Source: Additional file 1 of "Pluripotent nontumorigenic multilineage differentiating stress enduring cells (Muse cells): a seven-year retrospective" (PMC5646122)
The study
The authors review Muse (multilineage differentiating stress enduring) cells, a stem cell population found in mesenchymal tissues such as bone marrow, skin and fat. Muse-AT cells are those obtained from adipose tissue: lipoaspirate is treated with collagenase for 30 min at 37 °C, then kept about 12 h under severe stress (long collagenase incubation, no nutrients, low temperature, hypoxia), and the surviving cells are collected.

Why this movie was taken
To document the behaviour of Muse-AT cells in vitro, with no inducing treatment mentioned. It is a single greyscale field that looks like transmitted light; no fluorescent marker is mentioned. A yellow date and clock stamp is at top left, apparently running from 06/06/2015 15:15:37 to 08/06/2015 0:30:37 (the last date is hard to read), about 33 h. With about 134 distinct images, this suggests one every 15 min. Many file frames are repeats. Black side bars are padding. No scale bar is visible; the medium and substrate are not stated.

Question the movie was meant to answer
How do the distribution and arrangement of Muse-AT cells in the dish behave over time in culture?

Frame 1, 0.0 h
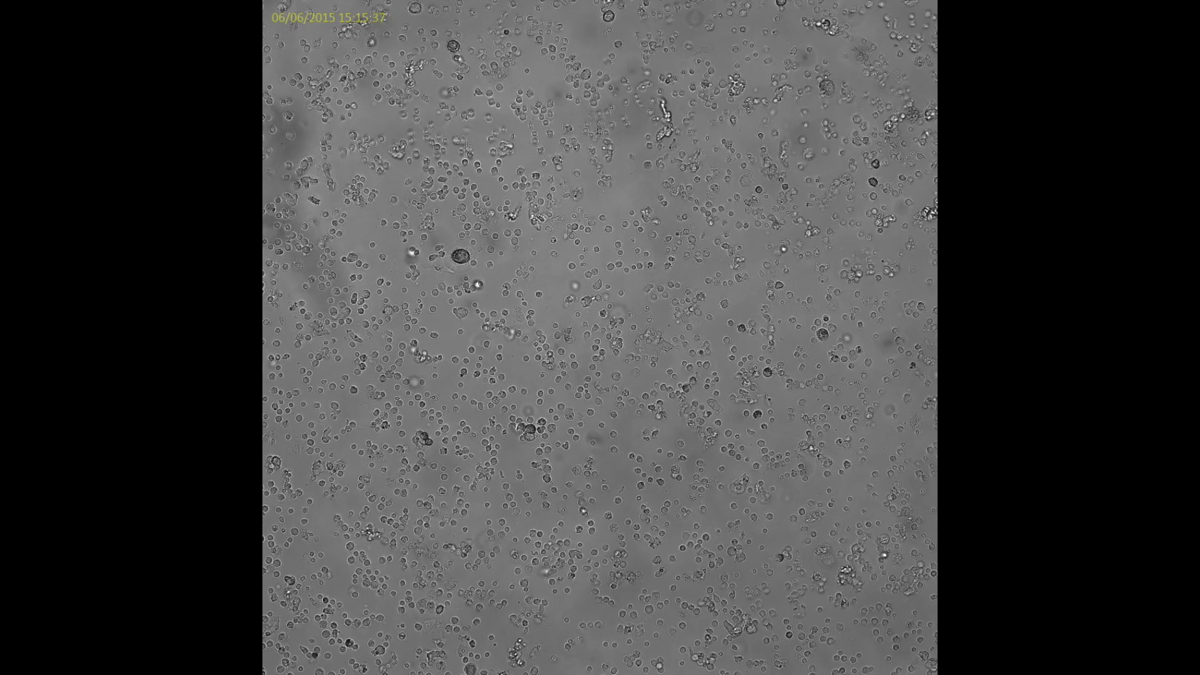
These are cells that survived a harsh selection. Human fat was digested with collagenase, then starved, chilled and deprived of oxygen, which should kill most adipocytes, stromal and blood cells and leave a preparation enriched in stress-tolerant Muse-AT cells. In other work, these cells grow either attached to a substrate or in suspension, where they form clusters resembling embryoid bodies (PMC3673968). A closely matching published protocol lyses red cells and seeds the rest on nonadherent plastic with 20% serum (PMC5442729); if this dish is the same, weak grip on the substrate should favour cell-cell contact. Clusters can arise by division of single cells or by cells meeting and adhering, and a time-lapse can help separate these.

At the start, the cells are mostly dispersed. Roughly a thousand small, round cells lie singly, in pairs or in short chains, with no obvious spreading or protrusions, as expected of cells that have lost their matrix contacts and have not re-formed adhesions. Small irregular, granular clumps lie among them, probably dead cells, membrane remnants or undigested matrix, though some may be early cell aggregates. A few much larger, dark, granular round cells stand out, including one in the close-up. Without a marker, I can't tell which cells are Muse-AT; many of the small ones could be residual blood cells, and the larger ones stromal cells or macrophages.

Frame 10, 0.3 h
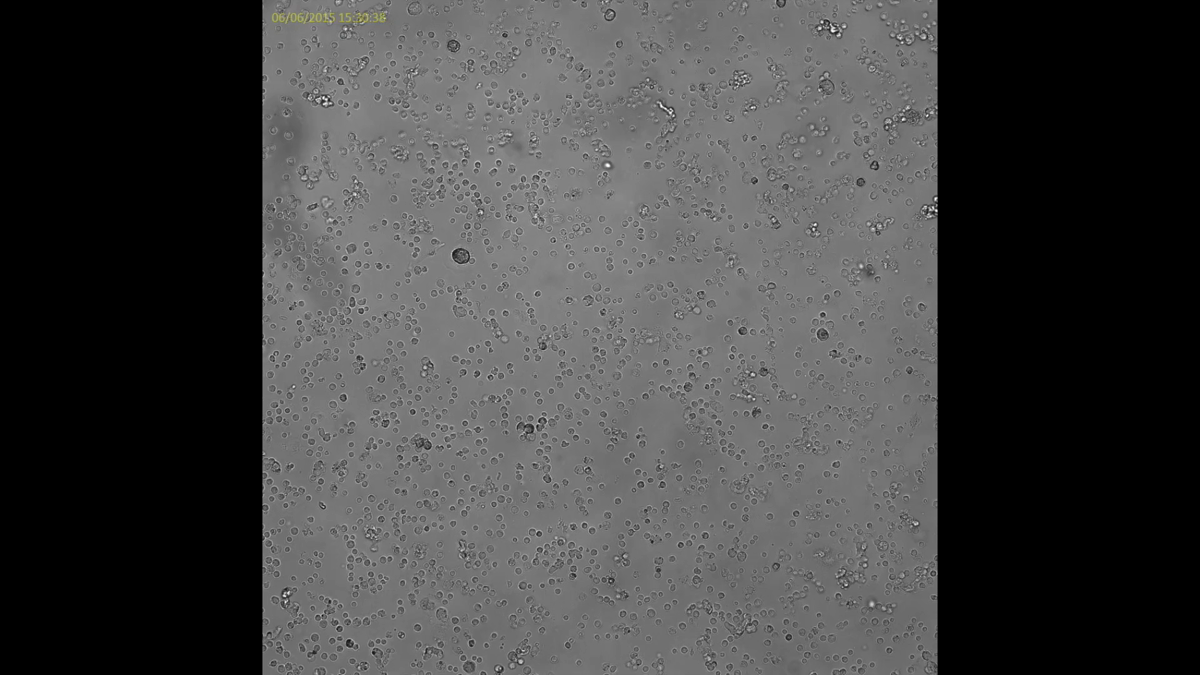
The small cells are still loose on the substrate, while several of the large cells already hold their places. In 15 minutes many small cells shift and change neighbours, so pairs and chains break up and re-form. In contrast, the big granular cell in the close-up and several others like it barely move. The large cells may have begun to adhere, for example through integrins, but greater weight alone could also keep them in place. No clear spreading supports adhesion yet.

The movements of the small cells could come from settling and convection after plating, or from crawling, as leukocytes do; one interval can't separate these. Out-of-focus bodies near the large cell have gone, so some material was still floating and has either sunk or drifted away. Some granular clumps have moved or changed outline, and a bright one now lies among the cells toward the upper left, probably carried in or gathered from loose material. I see no clear division, and the population remains dispersed.

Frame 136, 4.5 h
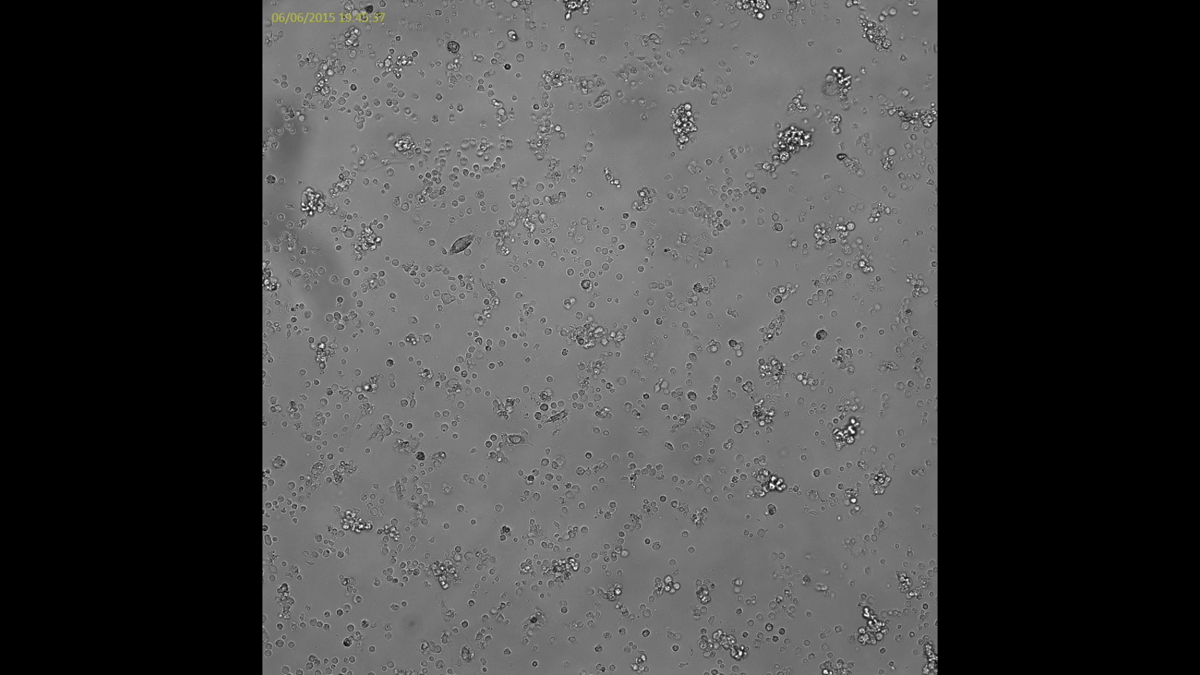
The population is now sorting into two behaviours: some cells attach and spread, while much of the loose material gathers into clusters. Clusters grow mainly by collection and merging. In the upper right, small groups and an elongated clump draw in neighbours from about 2.4 h, then round into compact, many-bodied masses by 3.8 h, leaving emptier ground nearby. That is too fast for division, since Muse cells elsewhere double in roughly a day or more. Cell-cell adhesion probably holds the masses together, but DNA from dead cells or tugging by crawling cells could also do so. Their bright, rounded contents may include dead cells, so these need not be Muse clusters.

The large granular cell left of centre stays roundish until about 2.4 h, becomes oval and is spindle-shaped by 4.5 h. This supports true adhesion, probably through integrins and actin-driven spreading. Several thinner elongated cells have also appeared, yet other large cells remain round, so recovery is uneven.

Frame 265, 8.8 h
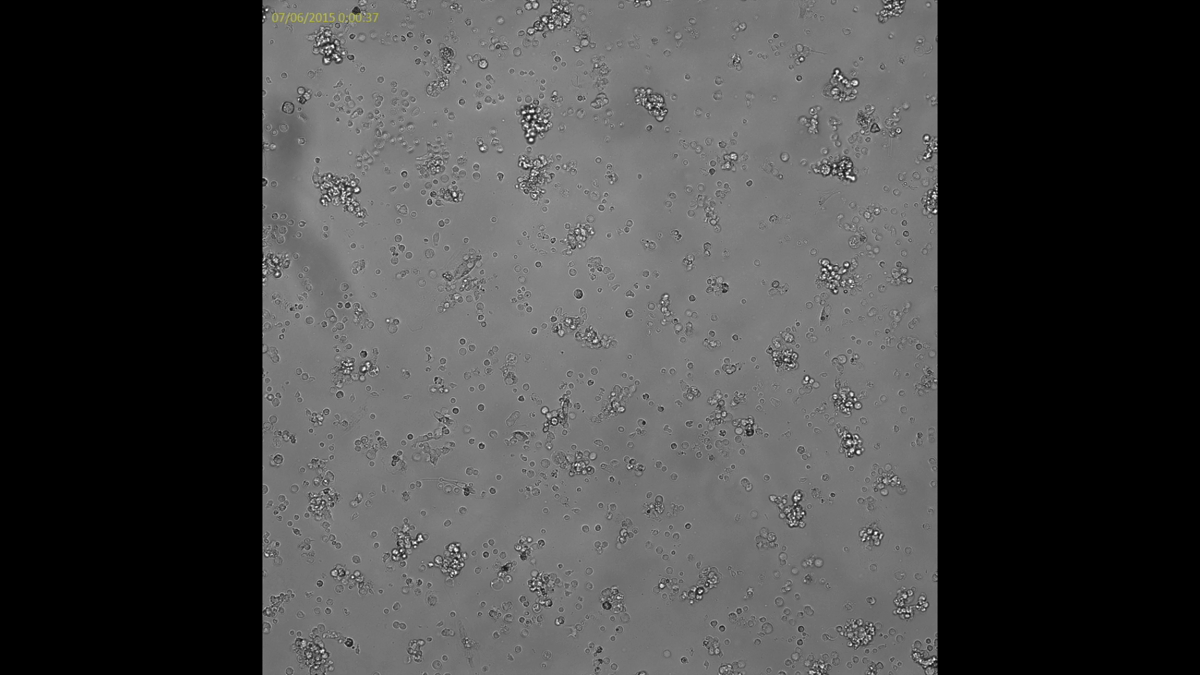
The population keeps condensing into many local clusters while more large cells attach. Left of the upper centre, scattered groups consolidate into compact masses by about 6.7-7.4 h, and near the left edge two neighbouring clusters appear to join. Again, collection outpaces any plausible division. The clusters aren't simply tightening: the one right of centre gathers, elongates by 6.7 h, then loosens and regroups. Individual bodies remain distinct, so these are loose aggregates rather than smooth, embryoid-body-like spheres. The earlier impression of steady compaction therefore needs softening.

A large, dark cell below that cluster stays round until 6.7 h, then elongates and is a narrow spindle by 8.8 h, showing delayed recovery of adhesion and cytoskeletal polarity. The earlier spindle left of centre lengthens and looks paler, probably flattening, as small bodies gather around it. This favours spread cells helping to build clusters, by sticking to or pulling neighbours, though passive trapping remains possible. Many small cells stay single.

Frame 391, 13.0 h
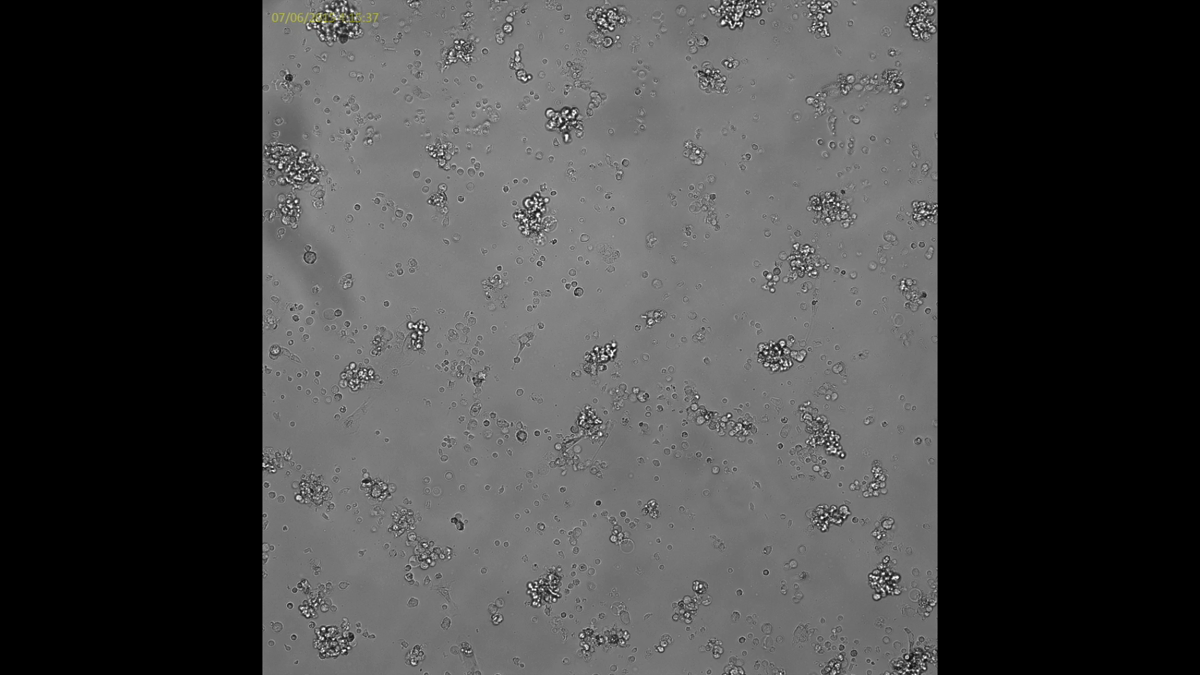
The clusters now travel as well as gather, which points to motile cells crawling within or beneath them. The group around the spindle left of centre shifts steadily through bare ground from about 9.5 h and ends as a small, bright knot. A cluster near the left edge moves outward overall, while a large dark round cell crosses its path: it reaches that cluster by 10.0 h, emerges on the far side by 11.0 h, touches the next cluster below until about 11.8 h and is alone on bare ground by 12.0 h. Such different paths argue against bulk flow or stage drift and weaken the passive-trapping explanation. The round cell may crawl by itself or be handed from one cluster to the next; either way its contacts are brief. Actomyosin-driven traction from attached cells probably hauls the clusters, although the drivers are mostly hidden beneath them.

Joining is selective and reversible. At the upper left, two masses touch by 9.5 h and round up into one by 12.3 h, so their contacts hold and the aggregate tightens. In the lower left, neighbours bridge at about 9.3 h but are separate again by 9.8 h, suggesting weaker contacts. Thin spread cells now show in the cleared ground, one with branching processes. I see no clear division, so relocation and merging still explain the growth.

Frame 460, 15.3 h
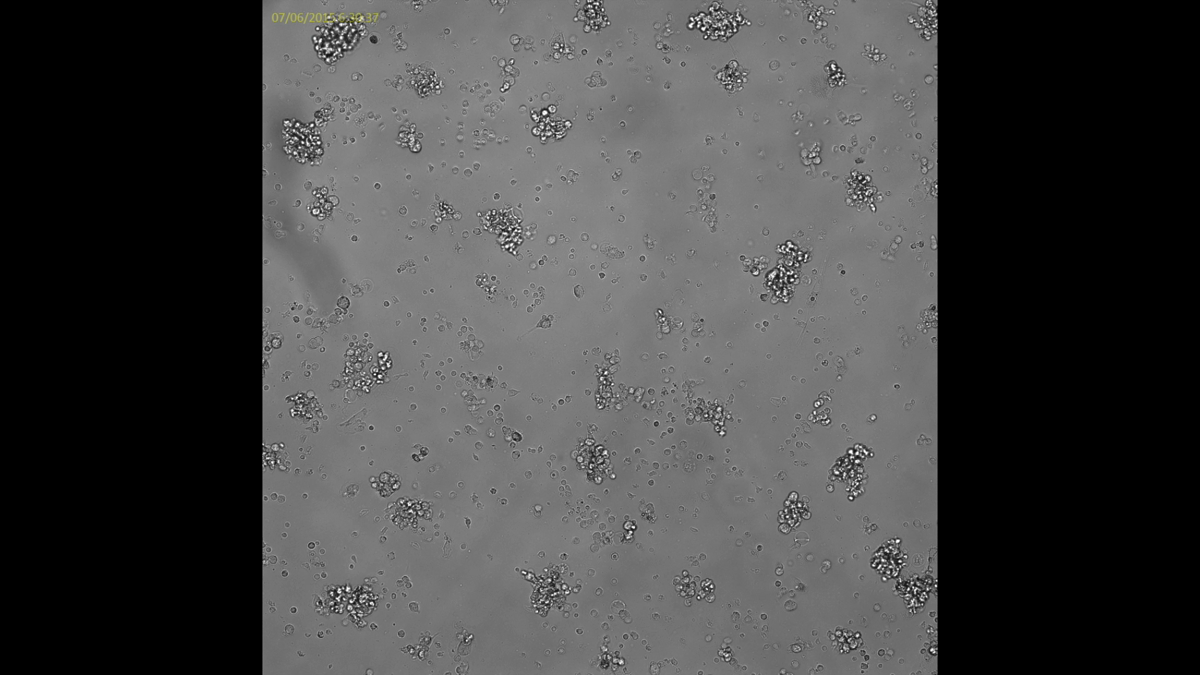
The clusters keep coarsening by travelling and joining, and their contacts prove plastic. Right of centre, a compact mass holds its place until about 13.7 h, then moves toward the cluster above it, which stays nearly still, and joins it by 15.3 h. Just below centre, the aggregate holding stretched cells splits into two by 14.1 h, then its parts re-form one mass by 15.3 h. Opposing pulls from cells inside, against weak or quickly renewed adhesions, would probably explain this. At the upper right, bodies strung along a broad, flat cell come apart by 14.0 h, and the larger part draws into one knot by 15.0 h, uncovering some of the cell. Perhaps the flat cell gathers them by contracting, though they could also pull on each other.

A lone spread cell near the centre becomes a narrow spindle, shortens, then advances with a long process trailing behind it, direct evidence of crawling. A small round cell touches its leading end from about 14.8 h and moves along with it, as a passive load would. The dark round cell near the left edge keeps travelling, now without a cluster; it stays round, so crawling and towing by an unseen cell are both possible. I see no clear division.

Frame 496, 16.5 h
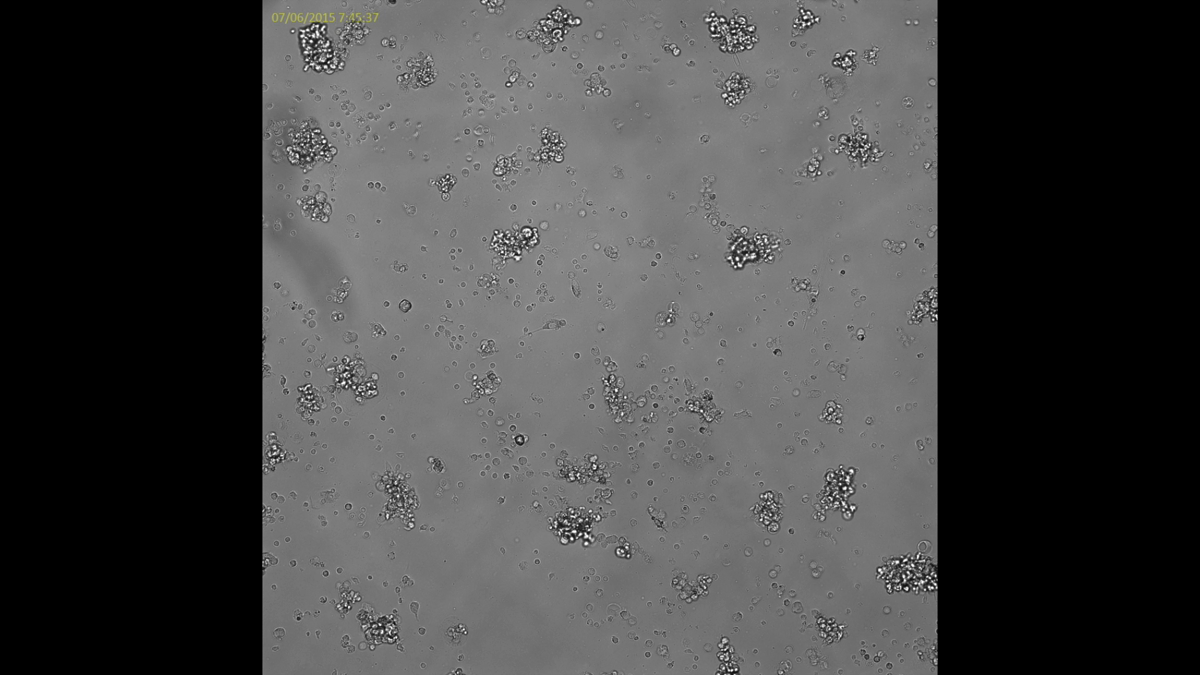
The clusters keep redistributing their cells, gaining some by fusion and losing others as they pull apart. Near the lower right edge, two neighbouring masses touch by 15.7 h and form one by 16.1 h; left of the lower centre, another pair becomes a single elongated aggregate. Meanwhile, the bottom-left mass stretches and separates into a loose and a compact part. The mass joined earlier right of centre tightens by 15.9 h, then moves away, leaving a small group beside a thin spread cell. Traction probably exceeds cell-cell adhesion at weak points. At the upper right, the small knot slides off the broad flat cell, which is fully exposed by 16.0 h and stays put.

The lower central cluster accelerates after 15.9 h and nears the cluster above, which loosens and widens. They haven't joined, and a chance path is as possible as attraction.

The dark round cell near the left edge follows a bending path alone across open ground. That favours its own crawling over towing, perhaps amoeboid, although an unseen thin cell could pull it. Near the centre, the spread cell that was advancing lengthens into a narrow spindle by 16.0 h with the small round cell still stuck to its leading end, so an attached cell can carry a round neighbour along. I see no clear division.

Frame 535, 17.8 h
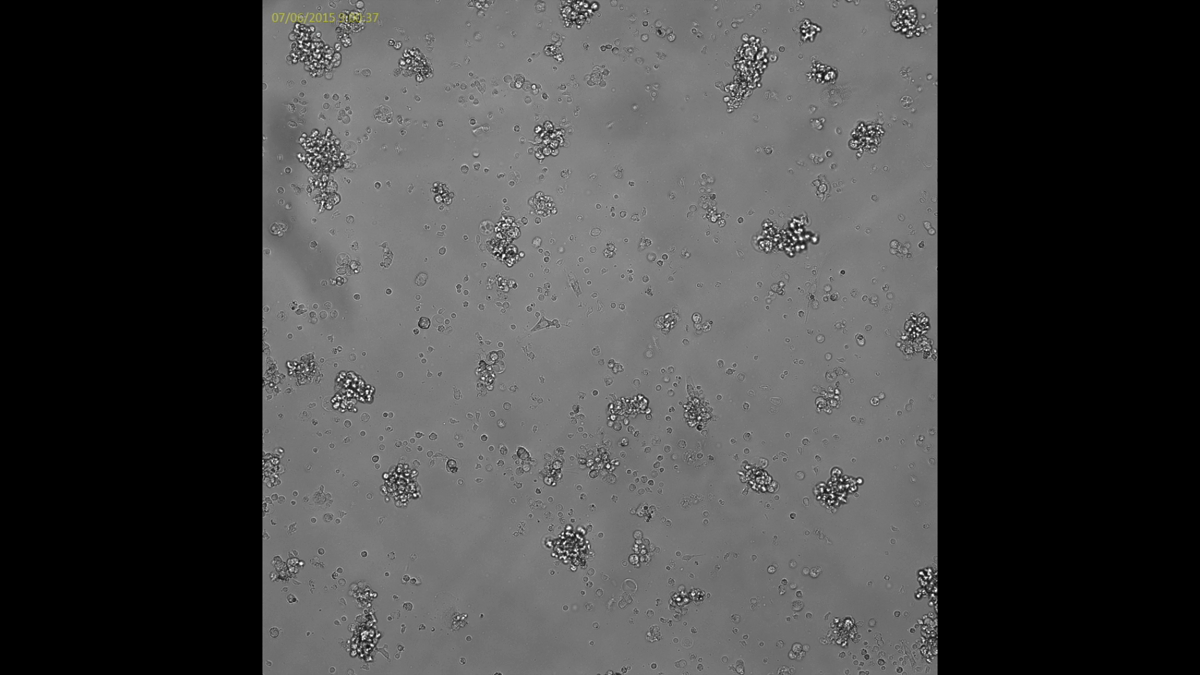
The clusters are still trading cells by fusion and fission, and nearing each other doesn't commit them to joining. The lower central mass, which had neared the cluster above, doesn't join it. A thin process projects from the upper side of the mass at 16.8-17.3 h, yet the mass then withdraws, while the cluster above pulls into two loose groups by 17.3 h. The approach may simply have followed a crawling cell's path, with no attraction needed. Elsewhere, contact does lead to joining: two masses at the upper right touch and form one elongated aggregate by 17.3-17.6 h, and near the left edge another pair meets by 17.8 h. Such outcomes fit short-range adhesion competing with traction from crawling cells.

The lone spindle near the centre broadens from about 17.1 h and becomes triangular, with several processes, by 17.8 h. It barely advances meanwhile, perhaps because competing actin-rich protrusions have replaced a single front during a pause or turn. The dark round cell toward the left keeps travelling without spreading, consistent with amoeboid crawling. I see no clear division.

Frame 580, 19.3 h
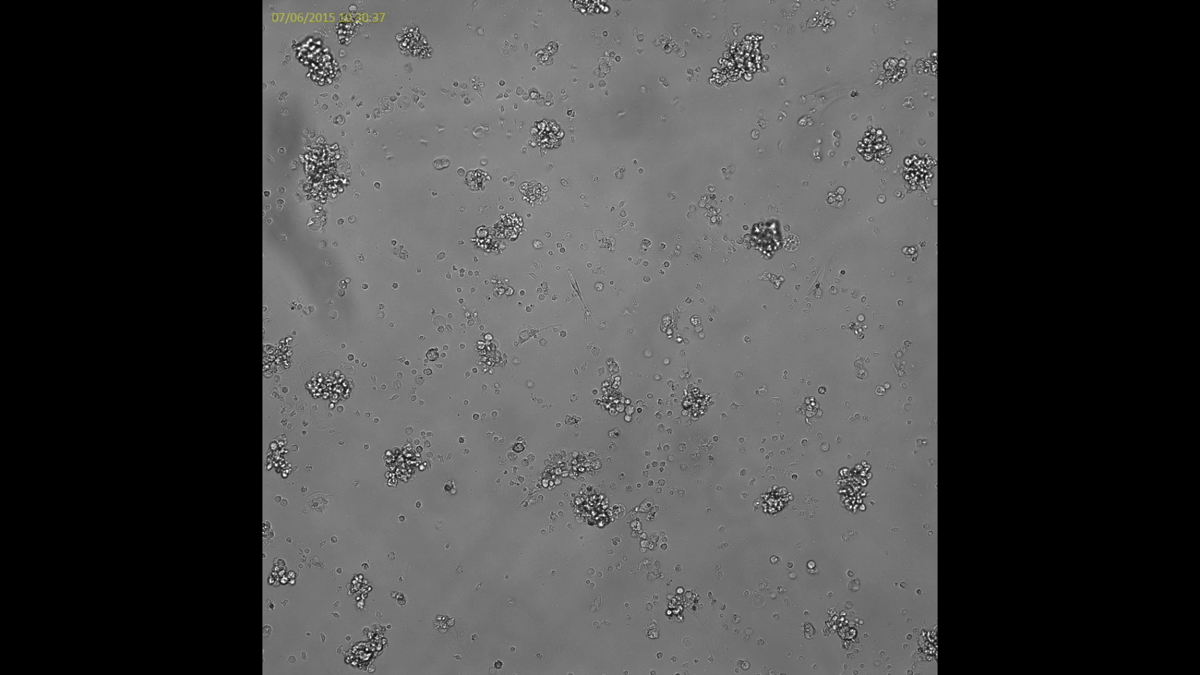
Clusters are leaving spread cells behind, so lying beneath a cluster doesn't make a cell its driver. A small cluster at the upper right moves away after 17.8 h from the broad, very flat cell that had lain partly exposed beside it. The flat cell stays put and stretches out long edges, behaving more like ground or an anchor for the cluster than its carrier. A spindle also protrudes from the underside of the lower central band, which formed when two loose groups rejoined by 18.3 h. Both are probably stromal-like cells, and the spindle could still pull its load by actomyosin traction.

The lower central mass reverses course. A thin process points from its upper side at 18.0 h; the mass then moves that way, stretches at 18.5-18.8 h and rounds up almost against the band. A crawler inside the mass would explain this, although the two remain distinct. Right of centre, the long aggregate swings upright, then contracts by 19.3 h into a compact mass partly out of focus, so its cells are probably piling upward.

The triangular cell near the centre repolarises: it narrows by 18.5 h, then its body shifts left, trailing a long process. That fits a pause or turn. I see no clear division.

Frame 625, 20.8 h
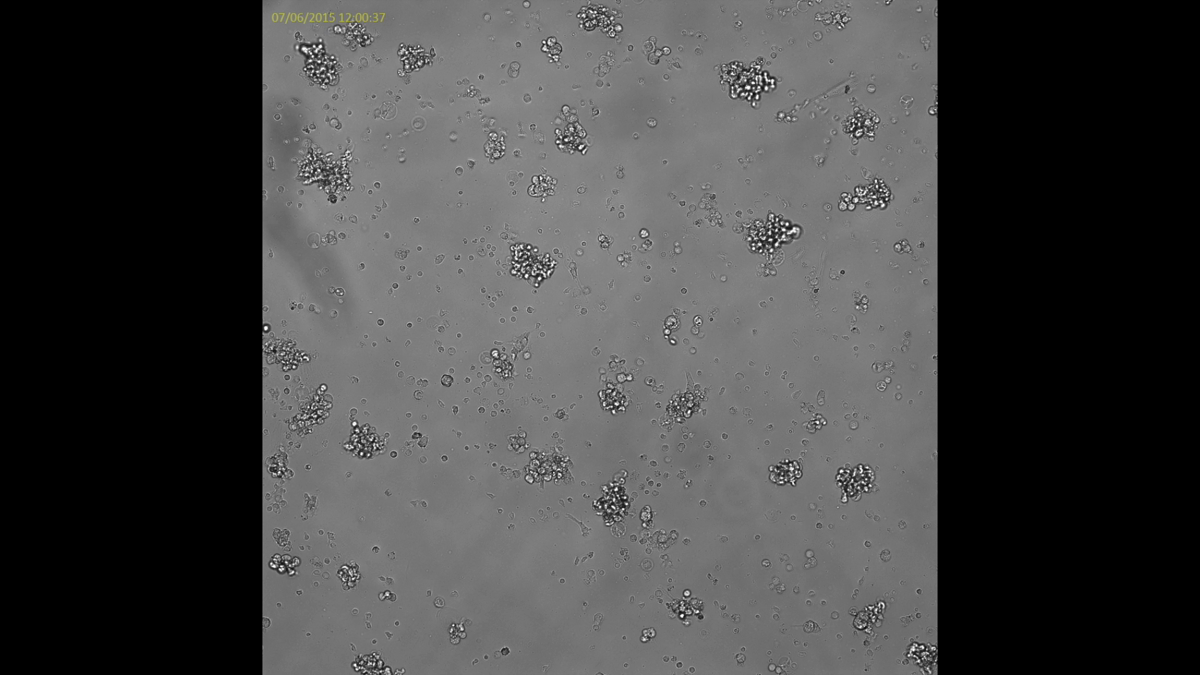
Contact between clusters doesn't always lead to joining. At the lower right, two masses come together by 20.5 h, apparently touching, but are apart again by 20.8 h; a pair at the upper right also nearly meets at 20.3 h, then separates. The lower central mass comes back close to the band at 20.3 h, with thin processes in the gap between them, and draws off again by 20.8 h. By contrast, the cluster left of the upper centre absorbs a smaller neighbour by 20.3 h. Probably only contacts that build enough adhesion before traction pulls them apart will last; between migrating epithelial cells, contacts last hours and are shorter on stickier ground (PMC3422298).

The spindle at the lower edge of the central band is exposed by 19.8 h. A spindle, perhaps the same cell, lies in the gap at 20.3 h, extends from the lower central mass at 20.5 h and is free on bare ground by 20.8 h, so one crawler may pass between two clusters. The band stays together, so the exposed cell wasn't essential to its cohesion. The formerly triangular cell retracts its tail by 19.8 h, re-elongates and reaches a small cluster. Right of centre, the compact mass loosens, so its piling up was reversible. I see no clear division.

